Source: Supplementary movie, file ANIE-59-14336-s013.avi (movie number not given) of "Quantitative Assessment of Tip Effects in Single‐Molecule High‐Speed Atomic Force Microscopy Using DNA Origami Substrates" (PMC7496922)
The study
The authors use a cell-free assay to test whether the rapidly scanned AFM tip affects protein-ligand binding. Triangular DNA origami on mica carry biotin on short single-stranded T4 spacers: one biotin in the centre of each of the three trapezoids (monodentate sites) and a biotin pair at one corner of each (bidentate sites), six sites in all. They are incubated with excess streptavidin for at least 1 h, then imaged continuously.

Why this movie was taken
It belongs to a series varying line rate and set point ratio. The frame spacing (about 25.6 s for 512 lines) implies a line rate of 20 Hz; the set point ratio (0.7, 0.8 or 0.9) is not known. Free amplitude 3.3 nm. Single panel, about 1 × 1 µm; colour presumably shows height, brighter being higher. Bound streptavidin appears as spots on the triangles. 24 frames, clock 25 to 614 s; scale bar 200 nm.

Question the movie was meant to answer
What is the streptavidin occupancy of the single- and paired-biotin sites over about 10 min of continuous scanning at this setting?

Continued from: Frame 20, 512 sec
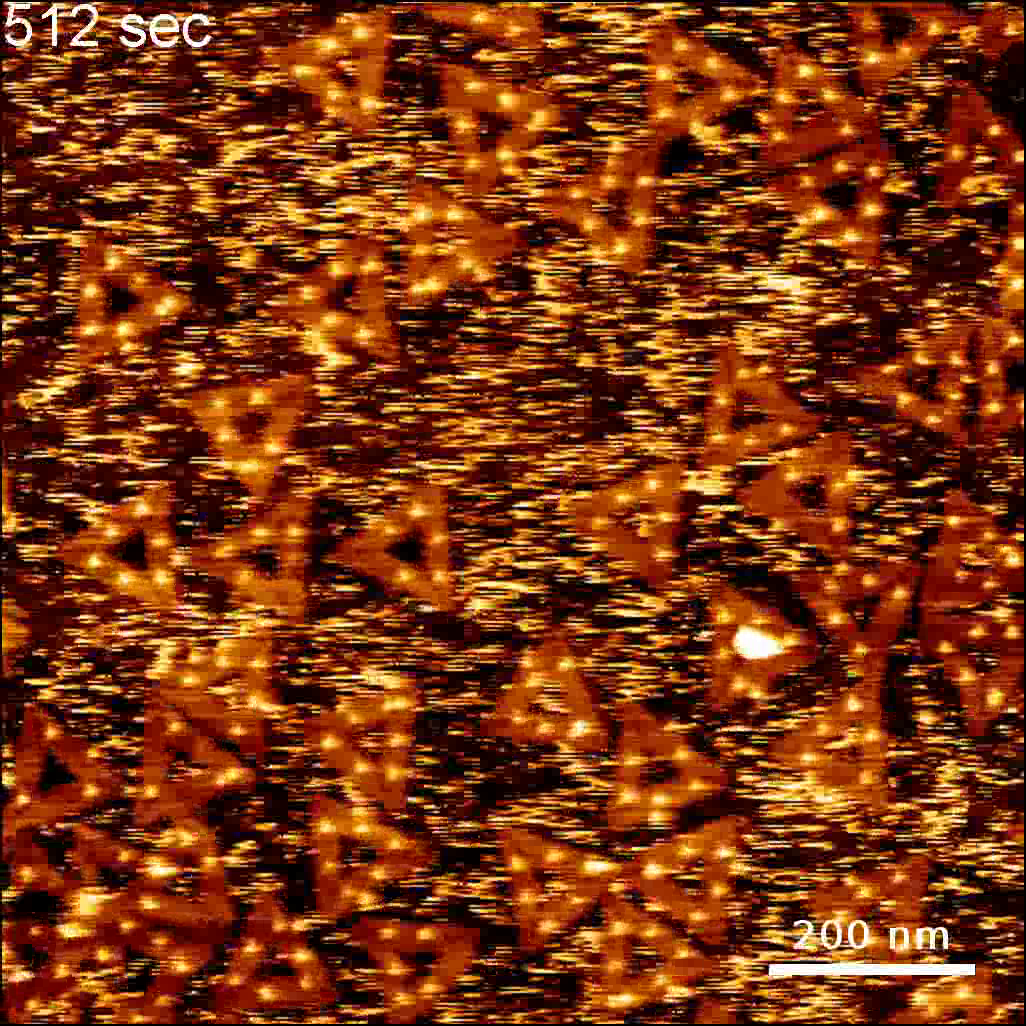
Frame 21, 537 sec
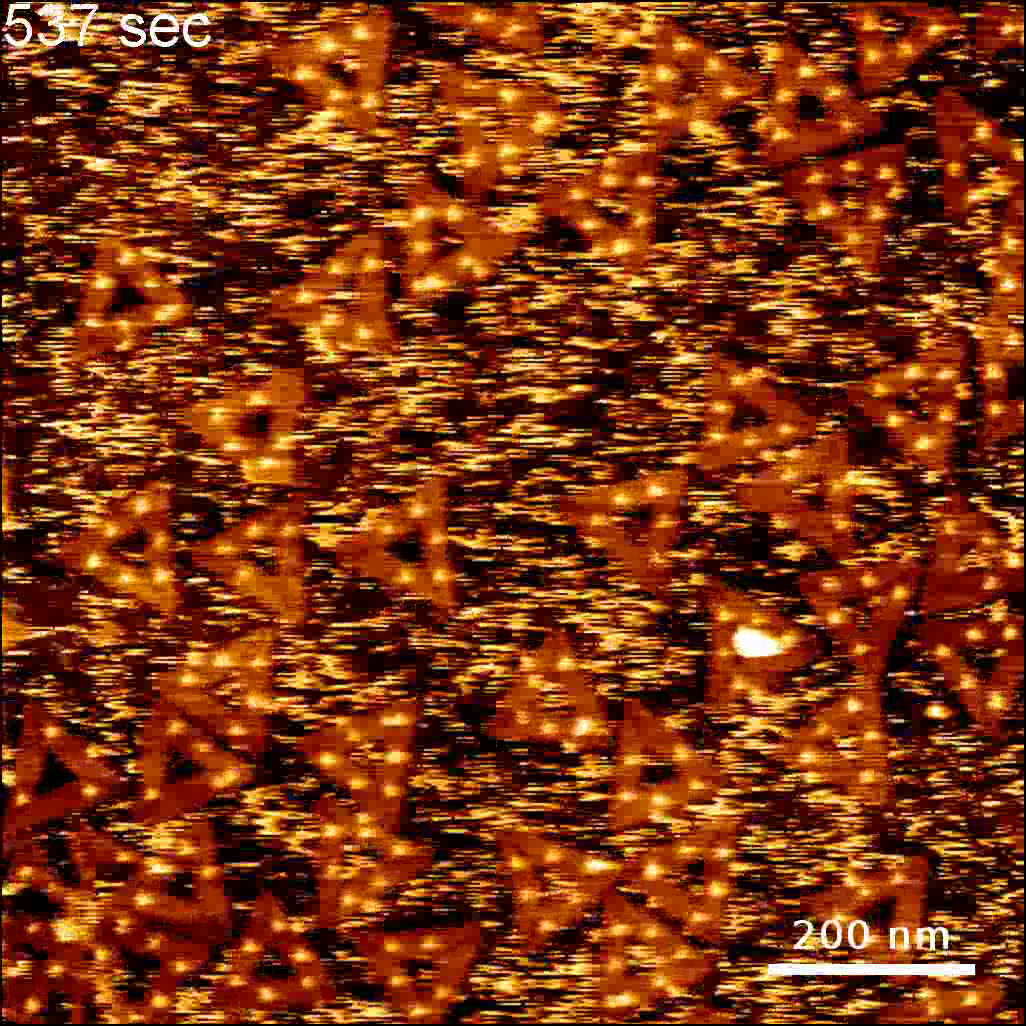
Mobile material, probably unbound streptavidin, exchanges with the openings of the DNA scaffolds instead of settling there. The triangle right of centre, filled in at the last scan, shows part of its dark opening again and still carries five spots on its frame, one on its lower right arm looking faint. The opening of the aggregate's upper neighbour, clear before, is now obscured. Such quick reversal fits weak, transient adsorption, unlike the persistent spots on biotin.

The scaffolds also keep yielding on mica. The isolated triangle above the left-hand row, which had paused, turned back by roughly 15°, undoing its earlier step, so it is rocking between orientations, not turning onward. The lower of the upper-right pair turned by less than about 10° and keeps its upper edge nearly parallel to its neighbour across a narrow gap. This again suits repulsion between crowded origami, though either the tip or thermal motion could have supplied the push.

The turned triangles keep several spots, and the right-hand triangle of the row keeps its pattern. Neither site type shows clear net loss, although refilling between scans remains possible.

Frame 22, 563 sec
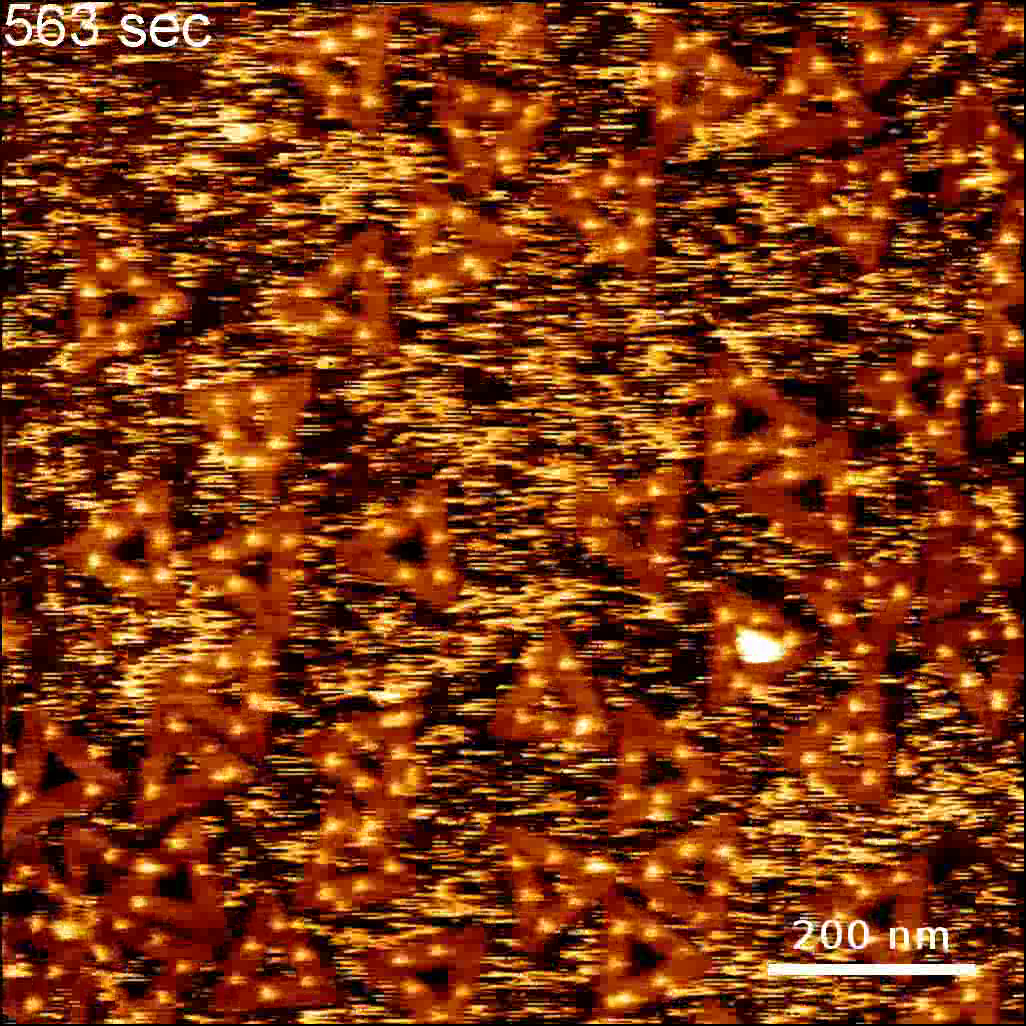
The DNA scaffolds still have not settled after more than nine minutes, but they rock more than they travel. The isolated triangle above the left-hand row swung back by roughly 15°, to within a few degrees of its orientation at 512 s, and keeps about five streptavidin spots in the same arrangement. The triangle left of the lower centre also turned back, by about 20-25° (the smallest turn that fits). Their contacts with mica are evidently broken far more readily than their biotin-streptavidin links, whether heat or the tip supplies the push. Repeated return suggests that some contacts survive each swing and act as a pivot.

Mobile material, probably unbound streptavidin, keeps exchanging with the scaffold openings. The aggregate's upper neighbour has cleared after being obscured for one scan, supporting weak, short-lived adsorption.

The triangle right of centre still shows five spots. The one on its lower right arm, faint last scan, is now strong again, as expected if a protein on a flexible tether varies in the height the tip can trace. The right-hand triangle of the row keeps its pattern, and neither site type shows clear net loss.

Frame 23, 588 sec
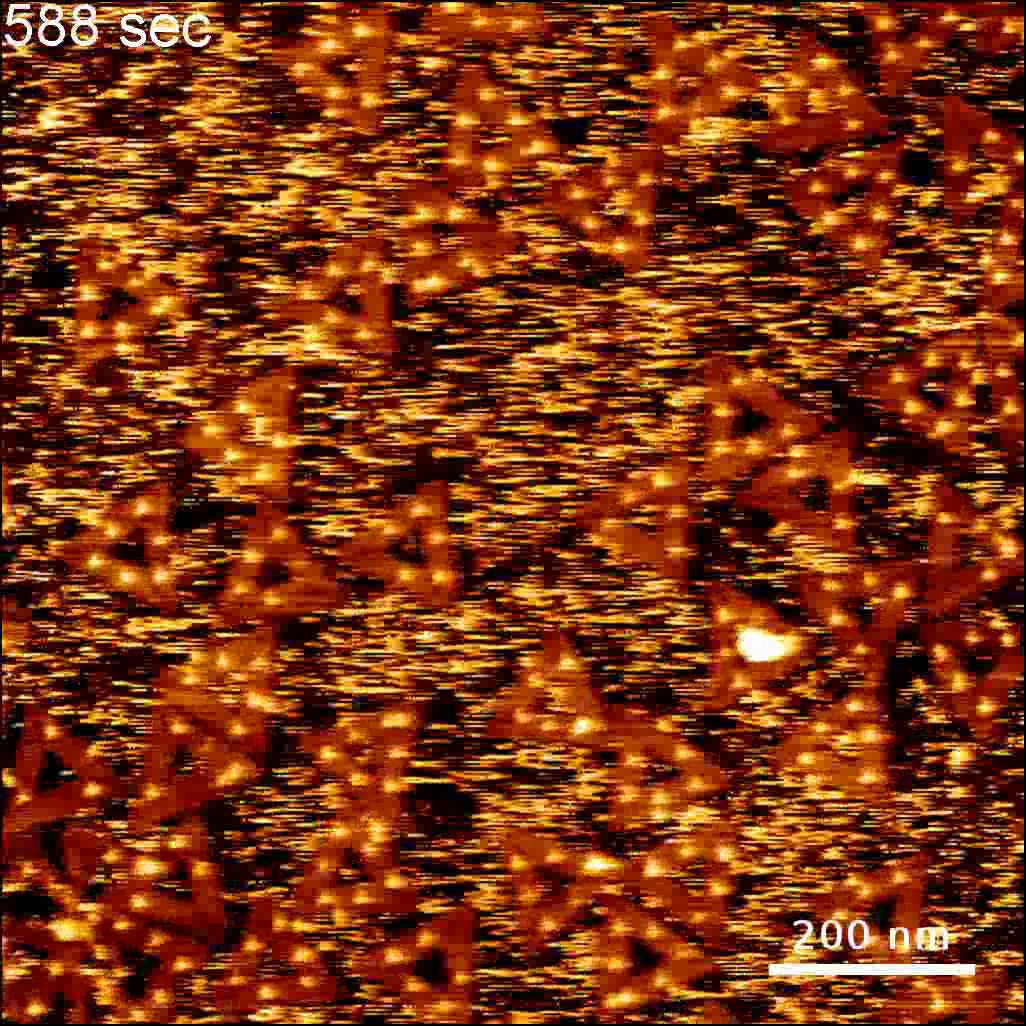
Two neighbouring DNA scaffolds lose their hold on mica in the same interval, but their motion does not look like one pushing the other. The isolated triangle above the left-hand row swung by roughly another 25°, again reversing its last move, and the middle triangle of the row, just below it, turned by about 45° in the same direction (the smallest turns that fit). Their facing corners lie close together. Corners pushing sideways on each other would tend to turn the two in opposite senses, so coincident thermal or tip-driven slips fit at least as well. The row's outer triangles held their orientation, as expected if adhesion varies locally. Farther away, a triangle near the top turned by about 30° and one at the bottom edge by about 10-20°.

Streptavidin again rides along: the isolated triangle shows about five spots and its lower neighbour at least four, and the right-hand triangle of the row keeps its pattern. The opening of the triangle right of centre looks filled again, probably by mobile streptavidin. Neither site type shows clear net loss, though exchange remains possible.

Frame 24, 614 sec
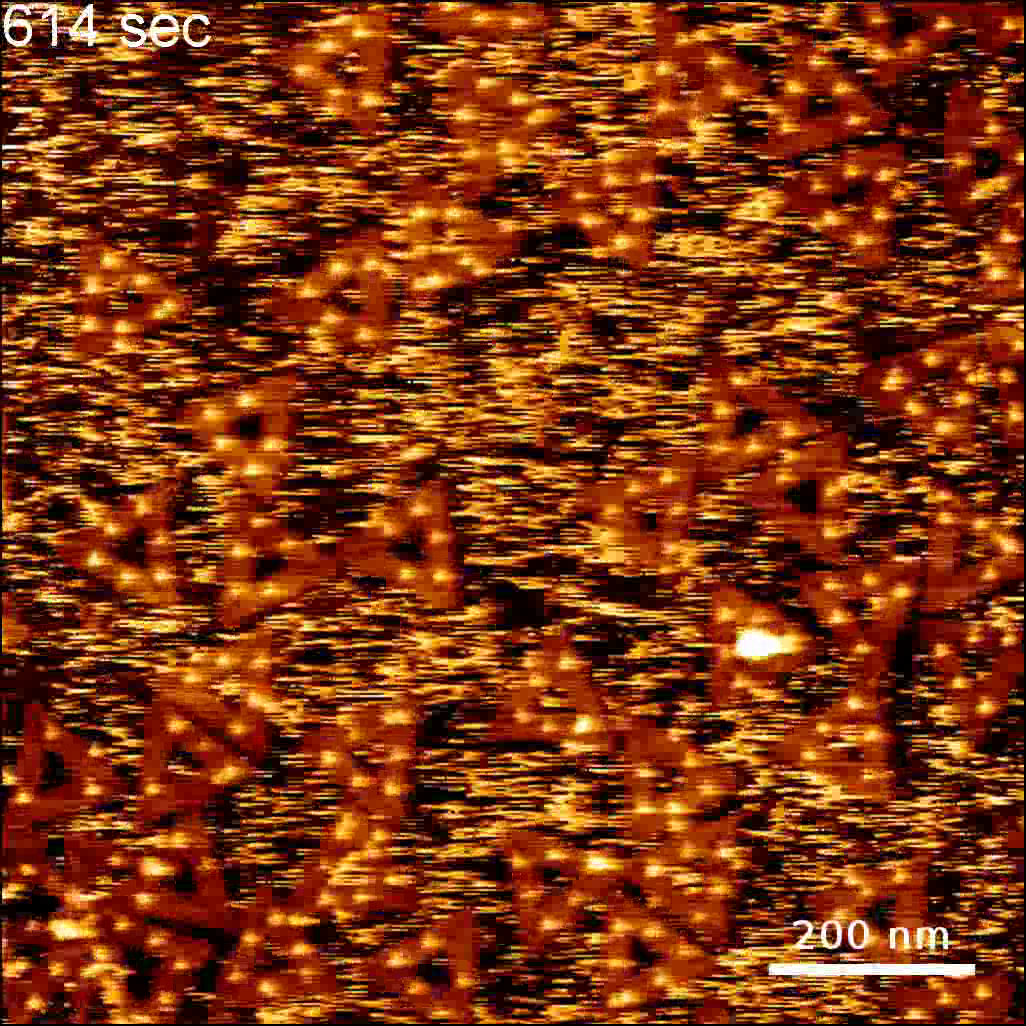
The same two neighbouring DNA scaffolds slip on mica again, this time in opposite directions. The isolated triangle above the left-hand row swung back by roughly 15°, to within a few degrees of its orientation at 460 s, and the middle triangle of the row turned on by about 20° (the smallest turns that fit). Their facing corners both swung toward the same side, as corners pushing on each other would. They turned in the same direction over the previous interval, however, so independent thermal or tip-driven slips remain just as plausible.

Both scaffolds still carry about five streptavidin spots, the upper one in the arrangement it had before its swings. Its opening is now clear and that of the triangle right of centre partly so, again fitting weak, brief adsorption of mobile protein. The right-hand triangle of the row keeps its pattern.

After about ten minutes of scanning, well-held triangles carry as many spots as at the start, about 5.6 on average, mostly in the same places. The mica contacts therefore appear to be the weaker link. The few sites that emptied, and the two that refilled, show that exchange does occur, and refilling within a scan could hide more, so bond lifetimes cannot be read from this occupancy.

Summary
Each DNA origami triangle is a flat scaffold on mica that offers biotin at three single and three paired sites. Streptavidin, a tetramer, can hold one biotin or bridge two. From 25 s, many triangles carried about five or six streptavidin spots, and most of these spots kept their places to 614 s.

A few proteins exchanged. Spots vanished from mid-trapezoid, probably single-biotin, sites on three triangles by 102-128 s; one returned by 256 s. A corner site blank at 102-179 s filled by 204 s, and another corner spot was lost by 435 s.

The scaffolds were less securely held. Several turned by 10-30° by 76 s, one isolated triangle turned about 60° by 153 s, and another had slid about 30 nm by 307 s. Later motion was mostly rocking: by 614 s the isolated triangle lay within a few degrees of its 460 s orientation. Moving triangles kept most of their spots, so DNA-mica contacts, probably cation bridges, seem weaker than biotin-streptavidin links. Thermal motion or tip drag could drive the movement.

Mobile material, probably unbound streptavidin, streaked the mica and came and went in scaffold openings.

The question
Occupancy stayed high. On 14 well-held triangles, averaged over several scans, strong spots numbered about 5.6, 5.7, 5.4 and 5.6 per triangle in successive periods, for six designed sites. Among some 30 triangles followed site by site, five sites changed lastingly: three probably single (all lost, one refilled) and two probably paired (one refilled, one lost). That is too few to compare the site types. In another study with much faster scanning (20 frames per second), streptavidin on single biotins fell by about 40% but on paired biotins by 10% or less (PMC11475364). I saw no comparable fall here. Site types were judged from position, rebinding within 25.6 s would be missed, and without other settings a tip effect cannot be isolated.

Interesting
First, bright streaks covered about 12-16% of open mica until about 330 s, then rose to about 19% at 460 s and 24% at 614 s. They also lengthened, and spots on the origami widened by roughly 10-15%. Streptavidin may be accumulating, but the widening points to tip wear, contamination or poorer feedback as part of the cause. Imaging a fresh area with the same tip, then the old area with a new tip, would separate these.

Second, scaffold mobility varies: some triangles turn repeatedly and return while others nearby stay put. This is clear, and probably reflects uneven DNA-mica bridging. Varying magnesium or nickel, and comparing continuous scanning with long unscanned pauses, would test adhesion and tip drag.

Third, three of the recorded losses came together by 102-128 s, and two of those sites then stayed empty despite a visible mobile pool. The protein may have left with its biotin strand, or the site may have been damaged, but with so few cases confidence is low. Adding fresh streptavidin after scanning would show whether such sites can rebind.

